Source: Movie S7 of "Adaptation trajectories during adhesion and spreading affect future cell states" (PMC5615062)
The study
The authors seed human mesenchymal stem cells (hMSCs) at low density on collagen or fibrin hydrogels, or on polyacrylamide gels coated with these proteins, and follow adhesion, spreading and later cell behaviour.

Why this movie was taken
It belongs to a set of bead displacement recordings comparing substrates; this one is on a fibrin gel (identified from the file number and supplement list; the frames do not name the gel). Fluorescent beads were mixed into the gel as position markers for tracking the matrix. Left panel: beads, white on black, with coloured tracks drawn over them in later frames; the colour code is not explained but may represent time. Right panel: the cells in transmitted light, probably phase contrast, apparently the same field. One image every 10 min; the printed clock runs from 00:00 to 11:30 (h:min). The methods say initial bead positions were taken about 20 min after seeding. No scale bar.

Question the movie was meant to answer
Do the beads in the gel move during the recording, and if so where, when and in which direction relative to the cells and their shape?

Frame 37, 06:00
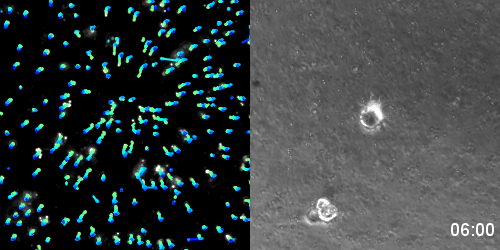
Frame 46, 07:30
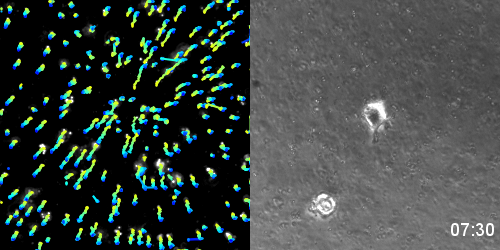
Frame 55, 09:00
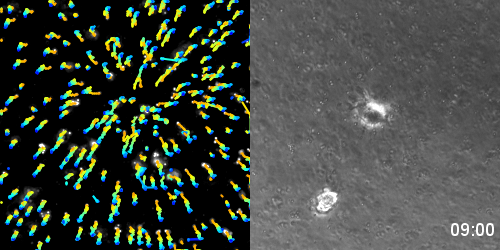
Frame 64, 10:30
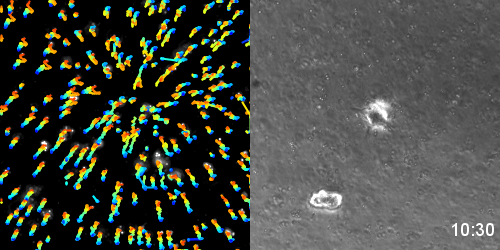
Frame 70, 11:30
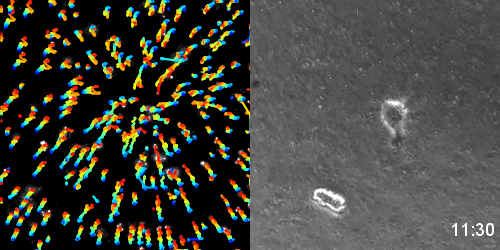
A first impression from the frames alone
The upper cell releases one traction axis and then pulls hardest across it. Seen: the upper-right fringe collapses at about 07:50 and gel on that axis recoils. New spikes appear at the upper left by 08:10, and from 08:30 to 09:00 gel comes in mostly from above left and lower right, with the strongest convergence of the recording. That grip then recoils at 09:20-09:50. The bead tracks show this as late hooked or added segments on the above-left side. Inference: the cell re-aims a contractile axis by nearly a right angle without ever flattening, as if sampling the fibre network. Re-gripping could also be random. The prompt pull across the old axis suggests that losing one anchor frees myosin tension or adhesion components for another.

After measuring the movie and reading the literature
Round stem cell swaps its pulling direction sideways
In one movie of one still-rounded stem cell on a fibrin gel, the cell let go of the gel along one diagonal, pulled hardest along the other over the next hour, then let go of that and went back to pulling near the first; why it does so was not tested.

Limits first: this is one cell in one movie, with three release episodes. No adhesion, myosin or fibre label exists, so no cause can be tested, and the swap was not found in the other movies that could be measured (0 of 3 opened; one of these was not testable).

What is seen is solid. The phase panel carries enough gel texture to follow the gel itself. With rigid drift fitted out, gel around the upper cell moves in along about 49 degrees (upper right to lower left) at 07:10-07:20. That axis starts to recoil at 07:30 and recoils most at 07:50, as the bright upper-right lobe collapses. From 08:00 to 09:00 gel is drawn in along 127 degrees, with the strongest step of the recording at 08:40-08:50. From 09:20 to 09:50 this grip recoils along 125 degrees, and a weaker pull at 40 degrees follows. The directions survive changes of centre, distance range, falloff and masking of the lower cell. Bead heads give 52 degrees for the first release, 125 for the start of the new pull and 146 for its recoil; for the whole 08:00-09:00 pull too few beads could be linked, and a cruder bead fit looked nearly isotropic. So the axis itself changes; it is not one axis growing and fading.

The suggested link, that losing one anchor brings on a pull across it, is only partly supported. Over the next 30 or 50 minutes pull lies 70-89 degrees from the released axis in 3 of 3 episodes (p = 0.022 by shifting the record), but over 70 minutes this is lost (p = 0.37), and only 1 of 3 episodes is followed by an unusually strong pull. The crossed axis had begun to shorten while the first was still releasing, changes of gel shape persist for tens of minutes anyway, and a downward process detaches just before the strongest pull. Random re-gripping with persistence is not excluded.

On collagen (S6) the axis turns without a comparable release, along a growing process; on polyacrylamide (S5) there is no organised pull; S4 is too crowded.

The paper shows one field per gel, total displacement and onset, not direction over time. It says bead motion ceased after 8.5 h; this cell's largest pull and recoil come later.

Oscillating matrix dipoles (PMC9395190) and recoil after adhesion failure (PMC6414652) are known. What remains new is the crossed swap, and return, in a rounded cell on fibrin: one well-measured case of a known kind.

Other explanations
1. Random re-gripping with tens of minutes' persistence (a sub-version of the best explanation). For: 1 cell, 3 episodes, fails at a 7-step window, axes also visit 77, 155, 1 and 98 deg; release on one axis and pull across it have the same deviatoric sign, so persistence alone (autocorrelation +0.57 at 10 min) gives part of the sequence. Against: 3- and 5-step tests at p = 0.022; cross-correlation of the 50 and 127 deg axes is -0.36 to -0.41 at +40 to +60 min, just outside a weak null, but not significant in the reverse direction. About 0.55; not excluded.
2. Passive rebalance: losing one dipole shifts the body and loads remaining anchors. For: the centroid drops about 7 px at 47->48 and the downward process is lost just before peak pull. Against: the pull grows for an hour to about three times the released amplitude. About 0.25.
3. Stage or focus jump. For: match falls to 0.70 at 47->48. Against: rigid drift is fitted out, the motion is anisotropic and cell-centred, beads agree (52 deg), release starts two steps earlier at good match. About 0.03.
4. Lower cell. Masking to 70 px leaves the axes unchanged. About 0.03.

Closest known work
Nearest, PMC9395190 (opened, passages): dipole and quadrupole tensors of matrix motion around fibroblasts in cell-derived matrix; contraction and extension oscillate beside the nucleus, also in non-migrating cells. Same: oscillating dipoles with a fitted axis. Differs: elongated cells, axis compared with motion; perpendicular minor dipoles mentioned only as a source of angular spread. Left as new: a large crossed swap of axis, and back, in one rounded hMSC on fibrin.
PMC6414652 (opened): fibre stretch, adhesion failure, sudden recoil and slingshot translocation; along one axis.
PMC2764386 (opened): on-the-spot protrusion and retraction moves collagen fibres; one legend notes a protrusion retracting on top while a new one extends at the bottom; no axis analysis.
PMC2711623 (opened): fibroblasts and hMSCs on fibrin, long-range asymmetric displacement along the cell's long axis; drug-released endpoints.
PMC2581916 (opened): periodic contractions in late spreading, period about 18 s, on a much faster scale.
PMC6396918 (search opening only): keratocyte principal traction dipoles reorient as cells turn.

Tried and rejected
Rejected as sources of the turn: drift, refocus step, centre, falloff, annulus, lower-cell pull; a fixed axis with changing amplitude. Not supported: strict order release then pull (overlap at 46-47); stronger-than-usual pull after every release (1 of 3); the crossed link at a 7-step window; the link on collagen. Weak tools: shuffle null ignores persistence; circular shifts give only 46 alternatives; colour-segment bead fit disagrees for 49-55 and head linking has few beads. Could not be run: many cells, spike angle against axis, adhesion or myosin imaging.

